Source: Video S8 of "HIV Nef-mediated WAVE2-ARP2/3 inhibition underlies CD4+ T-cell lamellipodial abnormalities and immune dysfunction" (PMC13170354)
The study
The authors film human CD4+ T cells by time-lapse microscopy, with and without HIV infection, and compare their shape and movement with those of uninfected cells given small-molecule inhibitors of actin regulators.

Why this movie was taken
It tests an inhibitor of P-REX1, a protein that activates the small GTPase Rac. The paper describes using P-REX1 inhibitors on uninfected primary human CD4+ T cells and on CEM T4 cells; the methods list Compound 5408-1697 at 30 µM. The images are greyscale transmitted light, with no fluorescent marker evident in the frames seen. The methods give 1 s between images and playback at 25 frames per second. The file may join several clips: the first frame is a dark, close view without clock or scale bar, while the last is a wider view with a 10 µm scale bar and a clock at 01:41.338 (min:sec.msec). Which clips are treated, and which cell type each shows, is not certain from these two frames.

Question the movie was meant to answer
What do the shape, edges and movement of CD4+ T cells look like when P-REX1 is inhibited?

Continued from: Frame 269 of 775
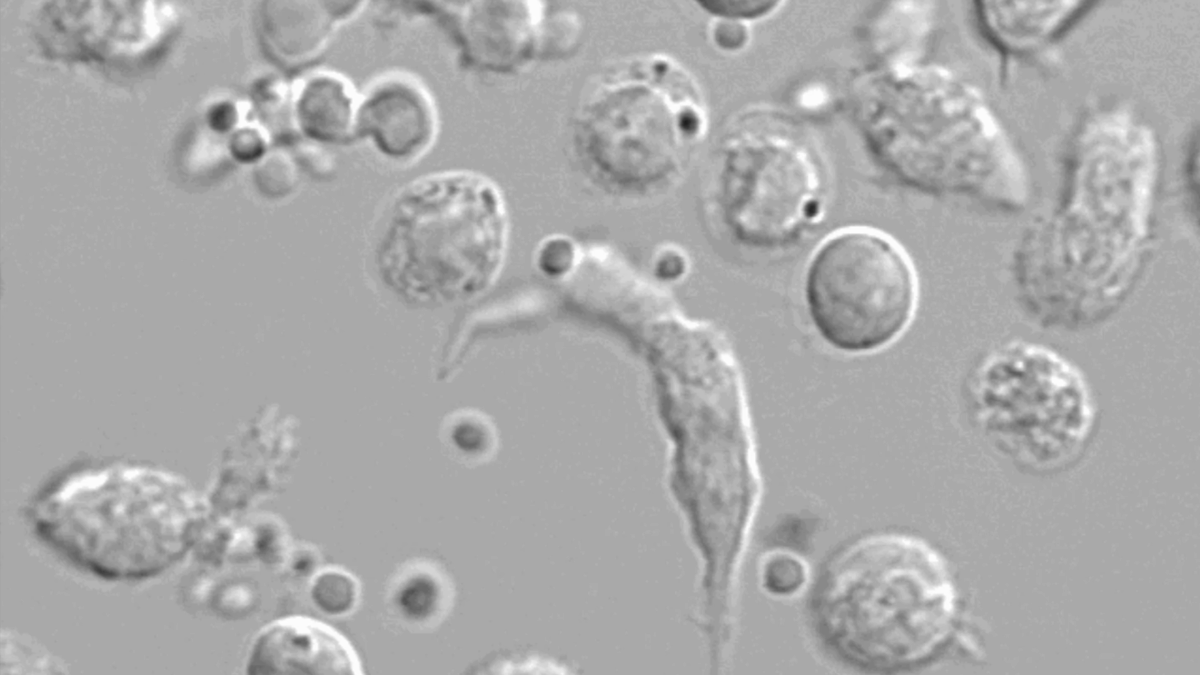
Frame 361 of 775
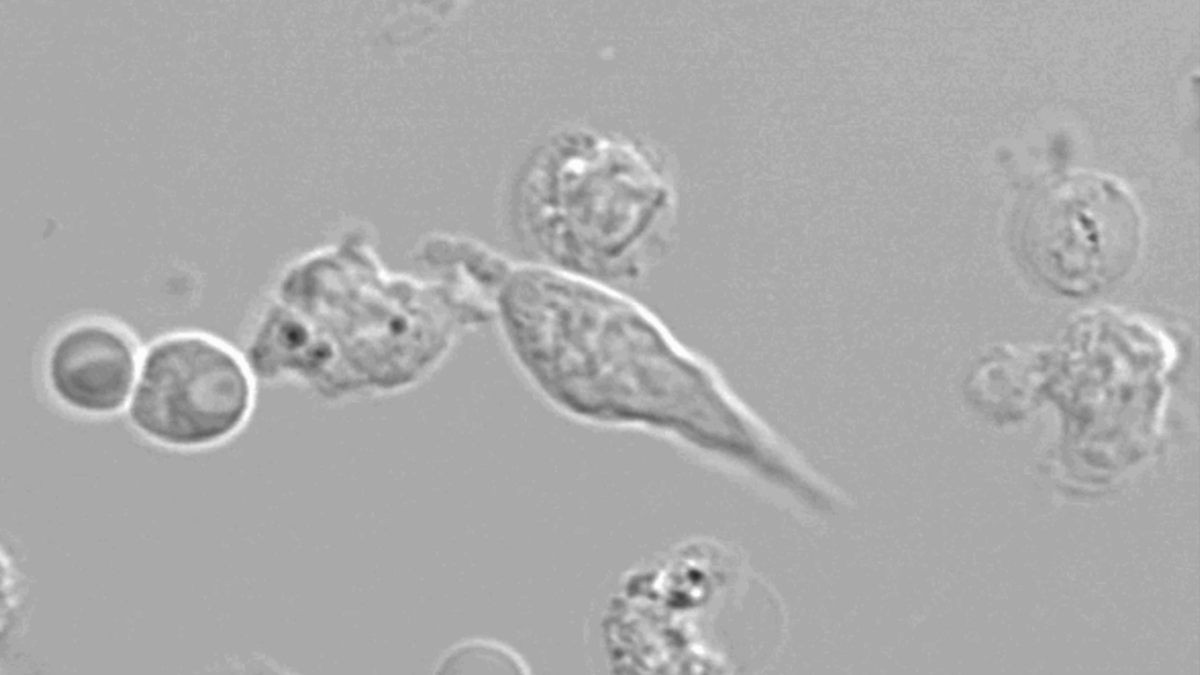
The long, bent cell gathers its contents into a compact body. It first hooked over, and a tight waist divided its granular body into two bulges. It then straightened, the waist disappeared, and the pale end segment shrank to a lumpy, forked appendage; last, the spindle shortened to an ovoid between this appendage and a thin straight taper. Myosin-driven contraction probably squeezed cytoplasm, and perhaps the nucleus, through the waist and out of that segment, which now resembles a uropod. The opposite taper could then be a front. In HIV-infected cells of the same study, the long 'rhino' process is labelled a lamellipodial extension, with the uropod marker at the other pole. Neighbours drifted with the cell, so this reshaping shows no clear crawling.

The film then cut to another field, where all the neighbours and the drift direction differ, so the spindle there is probably a different cell. It too has a knobbly process at one pole and a smooth taper at the other, and loses a mid-body constriction as a ragged, lobed cell meets the knobbly process. Contact could be adhesive or incidental.

Contractility and elongation clearly persist under P-REX1 inhibition, without an obvious broad lamella.

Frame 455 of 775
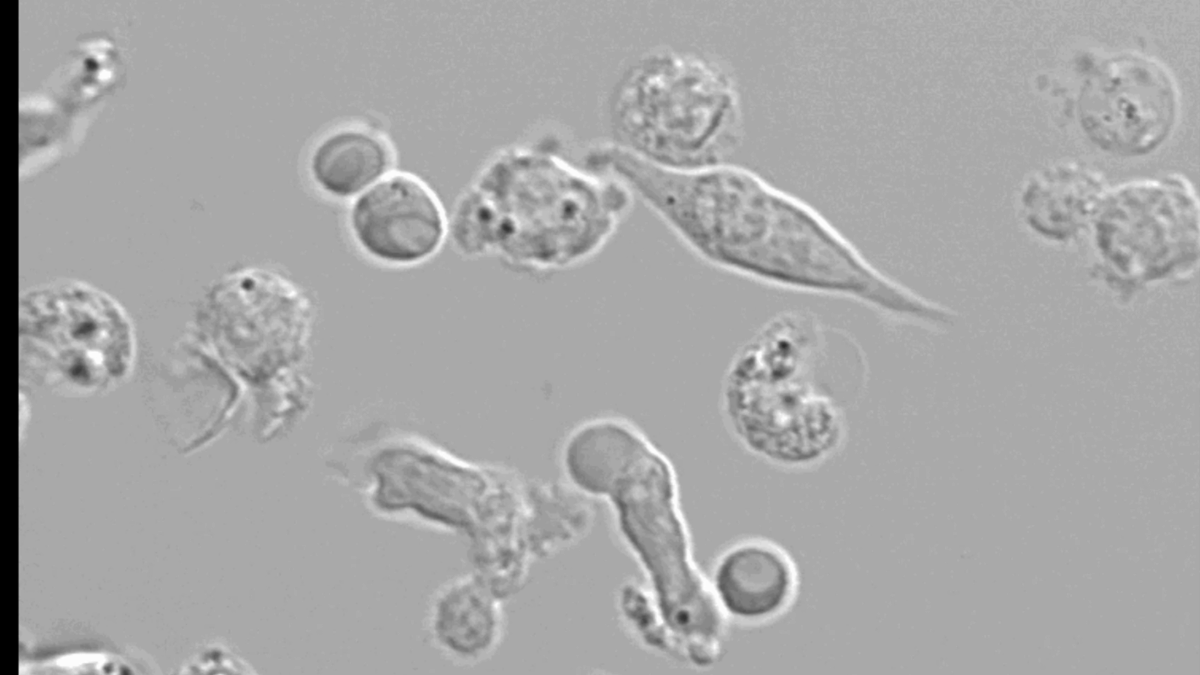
The spindle cell remodels both ends while holding a loose, temporary contact. Its lumpy process first draws into a smooth taper beside the ragged cell. Its body then shortens and the process reappears as a beaded strand. Finally the two separate, and the opposite taper swings around and lengthens. Cortical contraction, with weak adhesion stretching the strand, would explain this.

The film then replays the same sequence in a wider view from its start, so the spindle's restored contact is not new. In the current frame the ragged cell, the spindle and the joined round pair match an arrangement already seen.

A rounded cell waves thin, ribbed sheets and stiff strands from one side. These resemble actin-supported ruffles with retraction fibres, so sheet-like protrusion is not absent under P-REX1 inhibition. A club-shaped cell renews a granule-free dome above a narrow neck: the dome splits into lobes, rounds up, splits again and then enlarges as granules follow behind a curved border. Such cycles of swelling and refilling fit blebbing at one pole, with the beaded tail kept at the other. Neither behaviour reports Rac's state directly.

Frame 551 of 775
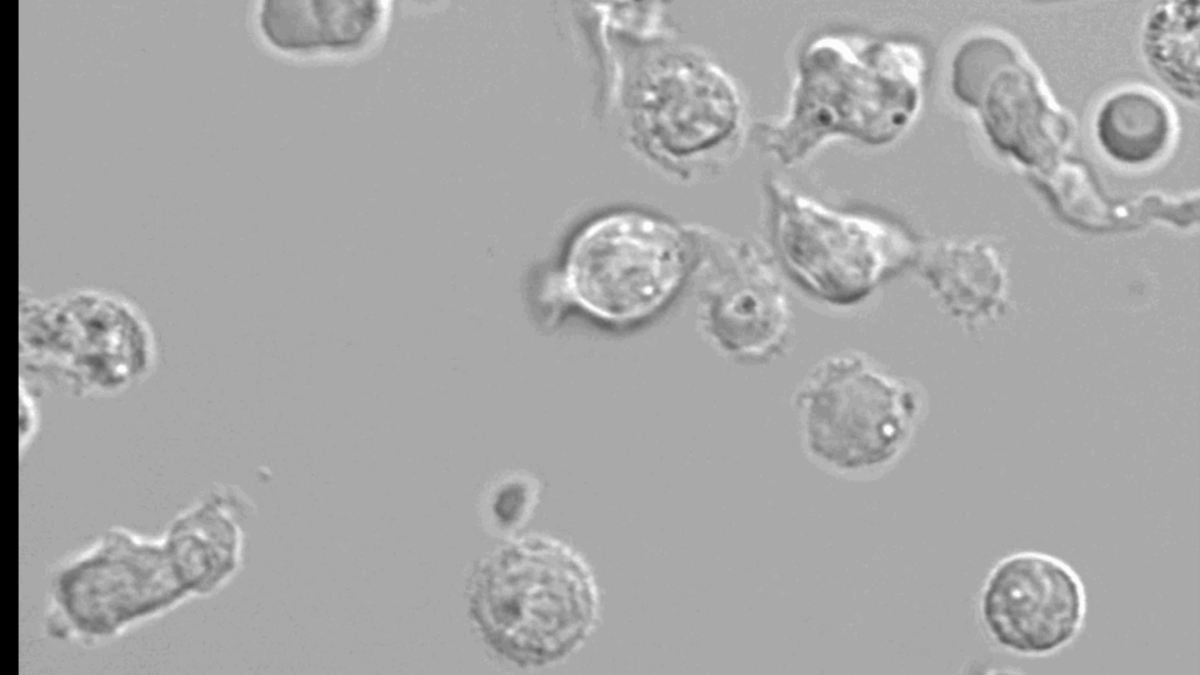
The club-shaped cell repeatedly renews its front by blebbing. Its clear dome splits into lobes, then granules fill most of it, leaving an arc-bounded cap. It re-expands beyond a narrow waist while the tail draws into a long, beaded strand. The dome is probably rebuilt in cycles of pressure, cortical repair and refilling.

The ragged cell switches to the same behaviour, first smoothing and elongating with clear lobes, then carrying a clear bulb on a beaded neck that has gone as it compacts. One cell briefly spreads a broad, thin skirt, then rounds and turns angular. Its long, knobbly tail shortens to a small, spiky lobe on a narrow neck, so that lobe is probably a constricted uropod. A rounded neighbour is linked to a similar lobe, which may instead be an attached cell fragment.

The ruffling cell keeps swinging stiff strands and thin sheets around its edge, so sheet-like protrusion persists alongside blebbing. Two granular cells stay put as others drift past, so traction remains unproven. Blebbing fronts with retained tails would fit reduced Rac-driven branched actin under P-REX1 inhibition, but the persistent sheets show that such protrusion is not abolished.

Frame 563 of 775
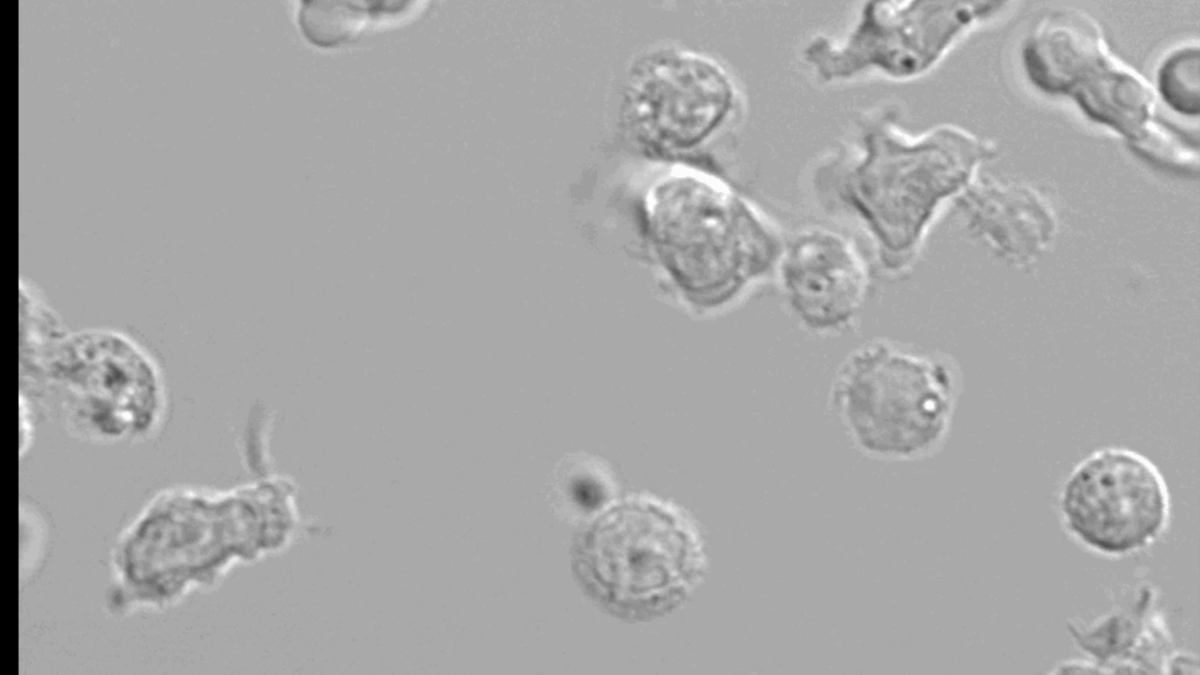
The angular cell changes quickly from a teardrop to a tall, ridged form, then to a star with drawn-out corners and pale, thin membrane at its edges. Its spiky lobe stays attached at one corner throughout. Cortical contraction between protruding or adhering points could produce these concave sides, and the thin margins may be actin-supported sheets, although folded membrane would look similar. The cell therefore still redistributes its cortex in several directions, without settling on one front.

Its round neighbour flattens and tapers toward its own small partner, then turns and touches a granular cell that has stayed in place. That partner rounds up with its own granules and the broad neck shrinks to a point of contact, favouring a separate small cell or fragment over a uropod.

The two-lobed cell roughens its flanks and raises a stiff process, as bundled actin might, while granular contents occupy the club-shaped cell's dome again. Most cells still drift, so this remodelling yields no demonstrable crawling. Under P-REX1 inhibition these cells thus keep an active cortex but show no stable leading edge.

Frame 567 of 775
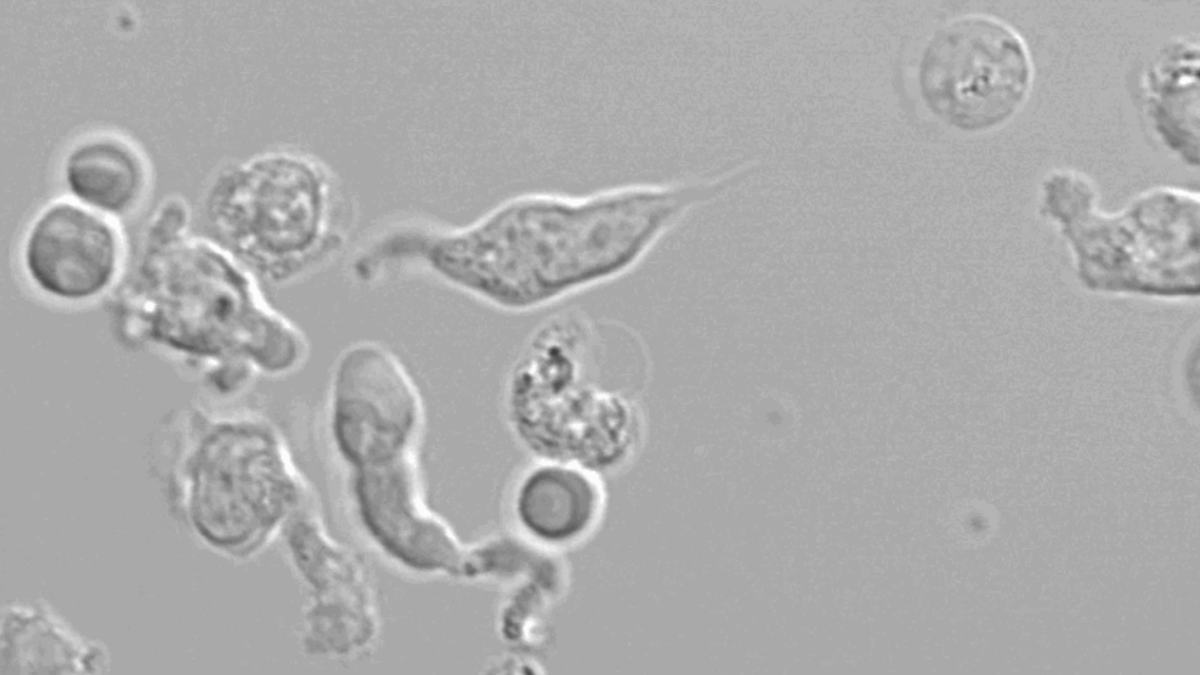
The film has cut back to an earlier moment of the sequence just seen, now in a closer view, so these shapes are neither a change from the last note nor an independent sample.

Elongation and blebbing again occur together. The club-shaped cell, now stretched, has a clear dome bounded by an arc from its granular contents, then a waist, then a narrow neck leading to a twisted, beaded tail. That fits pressure-driven membrane expansion at one pole and contraction, probably by myosin II, along the body. The spindle cell instead tapers to a fine thread at one end and carries a curved, blunt process at the other, with no broad lamella or obvious front.

The ragged cell bears blunt lobes in several directions, suggesting unfocused cortical activity. A coarse granular cell with a thin-walled, empty balloon is probably dying, so its balloon should not be counted as a motile bleb. All belong to the P-REX1-inhibited primary cells.

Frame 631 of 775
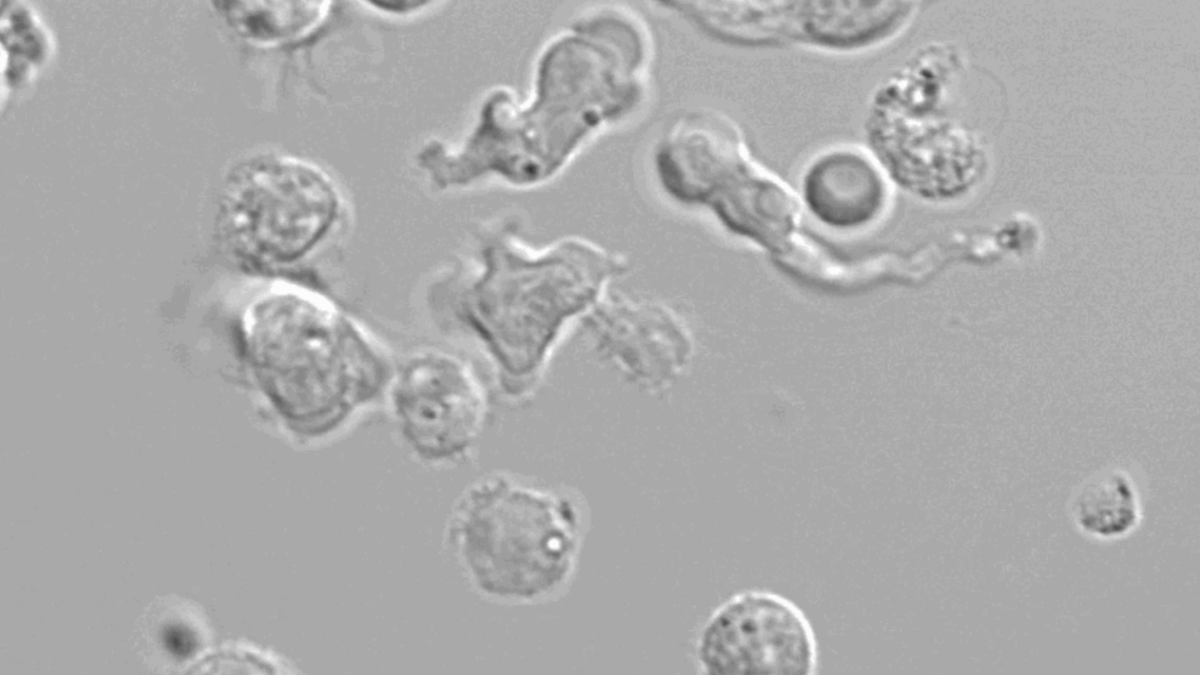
The film is replaying the sequence already described around the club-shaped, ragged and paired cells, so it repeats the earlier evidence for blebbing rather than adding independent cells.

This closer view shows the ragged cell settling on one axis. It starts with blunt lobes on several sides, changes where its rounded bulges form, then elongates with one clear dome opposite a knobbly tail. Myosin-driven flow of the cortex could gather contractile material at the tail and leave a weaker front, though a switch in blebbing site alone might suffice. The club-shaped cell forms a side lobe, then a larger, divided clear bulb, before granules refill most of it and the tail draws out.

The presumed dying cell keeps its thin balloon almost unchanged, supporting an inert swelling rather than a cycling bleb. It drifts at a pace and heading similar to the club-shaped cell, so vigorous blebbing still produces no evident crawling. Blebbing at one pole with a kept tail is therefore a clear behaviour of these P-REX1-inhibited cells, though no vehicle-treated cells are shown beside them.

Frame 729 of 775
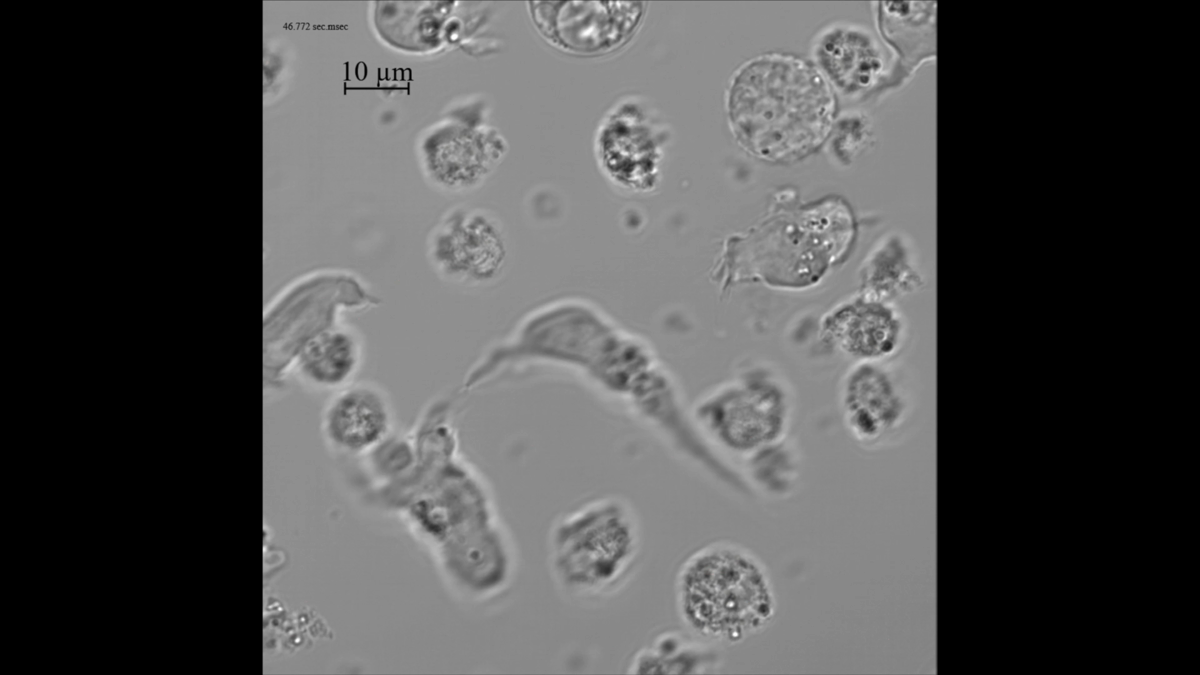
A new card names uninfected CEM T4 cells, a CD4+ T-cell line, again under P-REX1 inhibition, so these cells are not a later state of the primary cells. Here the central cell sustains extreme elongation, spanning roughly 60 µm along its arc by the scale bar, beside round cells of about 11–17 µm. Its narrow ends hold through 23 s of clock time while it drifts only about 3 µm and several neighbours drift 4–10 µm, so something probably holds it back. Strong cortical tension with poor tail retraction could produce its shape. Granules cluster at the neck, and a ridged bulge follows at the tail base, although defocus blurs the tail's fine end.

The fringed cell remodels faster: its large, granule-filled upper lobe is absorbed into a broad body that keeps stiff bristles at one pole, probably retraction fibres or bundled actin. The cell below loses its pointed end to a blunt one, while its opposite process now meets or overlaps the arced cell's tip.

Many coarse granular cells change less and may be dying. Extreme elongation thus occurs in the inhibited line as in primary cells, but no untreated CEM cells are shown for comparison.

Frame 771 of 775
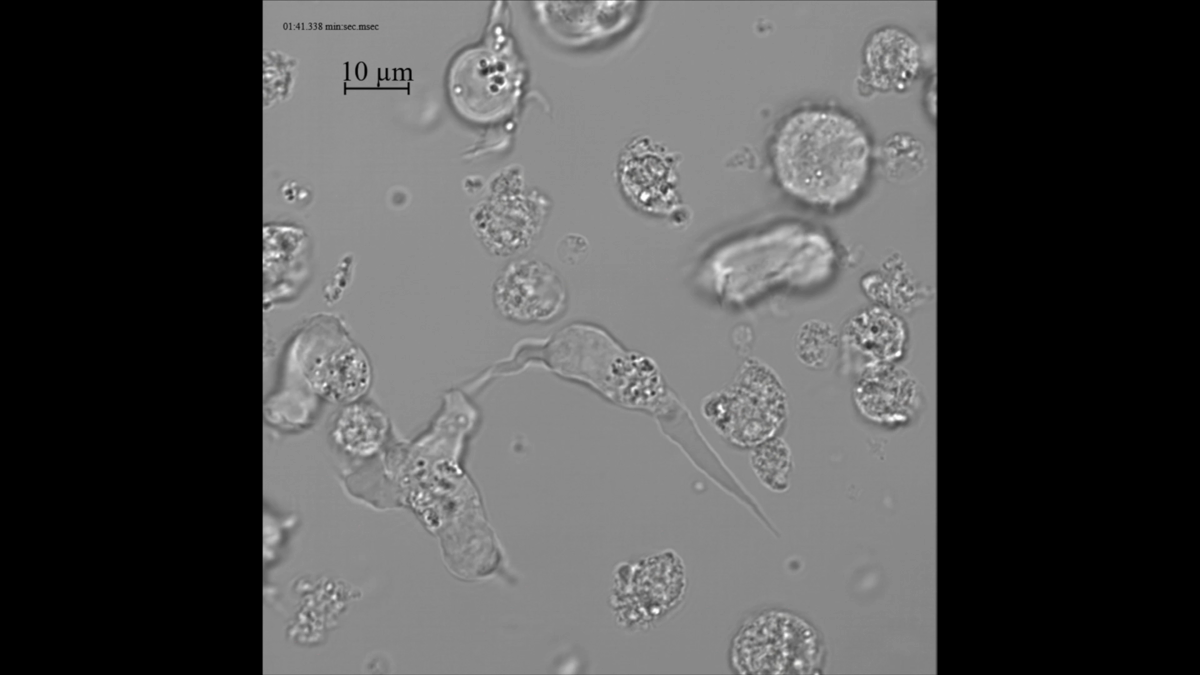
The arced cell keeps its extreme elongation for another 55 s of clock time. Now sharply focused, its granules form a compact cluster between a clear body, probably nucleus-filled, and the tail. In polarised T cells, organelles and the centrosome usually sit behind the nucleus, so this tail could be an overstretched uropod. However, the study labels similar long processes in HIV-infected cells as front extensions, and without organelle markers the polarity stays open. The tail's ridged base smooths as it tapers to a thread, so those ridges were probably membrane folds. Its opposite tip stays against the lower cell and the whole cell moves only about 3 µm, while free granular cells drift 7–8 µm, so weak tethering could help maintain the stretch.

The lower cell remodels more: beside a thin side web, its blunt, clear end grows a small spike. The fringed cell absorbs another side lobe and for a time strings a thin strand to a granular neighbour, and the curved cell loses its point as it folds around a granular cell.

Cortical remodelling thus continues with long, unretracted processes and little evident crawling in P-REX1-inhibited CEM cells. That could fit impaired Rac signalling, but without untreated CEM controls it does not demonstrate it.

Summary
T cells move by coupling protrusion, driven by Rac and branched actin or by pressure (blebs), to myosin contraction and rear retraction. P-REX1 is one activator of Rac. Title cards state that every clip shows uninfected cells under P-REX1 inhibition: primary human CD4+ T cells (to frame 633), then CEM T4 cells (from 711).

Clips differ in cells and some repeat, so differences between them are not a time course. In the first (frames 35–133), a long-tailed cell repeatedly pushed out clear lobes, and granular cytoplasm followed. Tailed, spiky, round and probably dying cells shared the second (137–265), mostly drifting. In the third (269–331), a bent cell shortened into a compact body. In the fourth (335–415), a spindle held a brief contact and a club-shaped cell cycled its dome. A wider view replays this clip and continues it (417–565), with a ruffling cell waving thin sheets and an angular cell becoming a star; a close view then repeats its last part (567–633).

In the timed CEM clip, one cell stayed extremely elongated, roughly 60 µm, through 78 s (clock 0:23 to 1:41), while neighbours remodelled. Cortical activity was vigorous, but crawling was never demonstrable.

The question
P-REX1-inhibited cells are strikingly varied: long-tailed or spindle-shaped (43, 269, 771), blebbing at one pole (43, 133, 551), spiky or star-shaped (563), or round. Broad, stable lamellae are scarce, yet thin sheets and stiff processes persist (455–551), so protrusion is not abolished. Movement is mainly drift with weak or transient contacts (229, 265), and long processes often fail to retract. The study's untreated primary T cells on fibronectin look different: they crawl past immobile neighbours behind broad, ruffled fronts, with short uropods.

One-pole blebbing and long processes resemble what the study shows with an Arp2/3 inhibitor and in HIV-infected cells, and in primary CD8+ T cells less Arp3 swaps lamellipodia for blebs [PMC7028084]. Reduced Rac–Arp2/3 signalling is therefore a plausible cause, but not a measured one. No vehicle control, Rac readout or cell count appears here, the substrate is not stated, and many cells look unhealthy. Another P-Rex inhibitor, PREX-in1, killed HEK-293 cells at 10 µM over 24 h [PMC9645260], so toxicity must be excluded.

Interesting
1. Clear lobes bounded by arcs repeatedly refill with granules (43, 133, 551). This suggests bleb cycles, with the arc as old cortex, that renew a front without producing traction. Bleb identity: fairly confident. Test: image F-actin and membrane markers together, add blebbistatin, and compare confined cells with cells on ICAM-1.

2. Several cells pair a knobbly process at one pole with a long smooth taper at the other (229, 331, 415). The taper may be a stretched tail, or a front extension as the study labels the 'rhino' process in HIV-infected cells. Contact may also hold it (169, 771). Confident that the form recurs, unsure of its polarity. Test: label nucleus, centrosome and a uropod marker, follow F-actin, and sever the contact by laser.

3. Granules gather in compact clusters in both the arced CEM cell and its lower neighbour (771), instead of filling the body as in the primary cell of frame 43. They could be lysosomes or lipid droplets collected near the centrosome, a stress response, or a trait of the line. Low confidence. Test: LysoTracker, lipid and centrosome labels with a viability dye, in inhibitor- and vehicle-treated CEM cells.

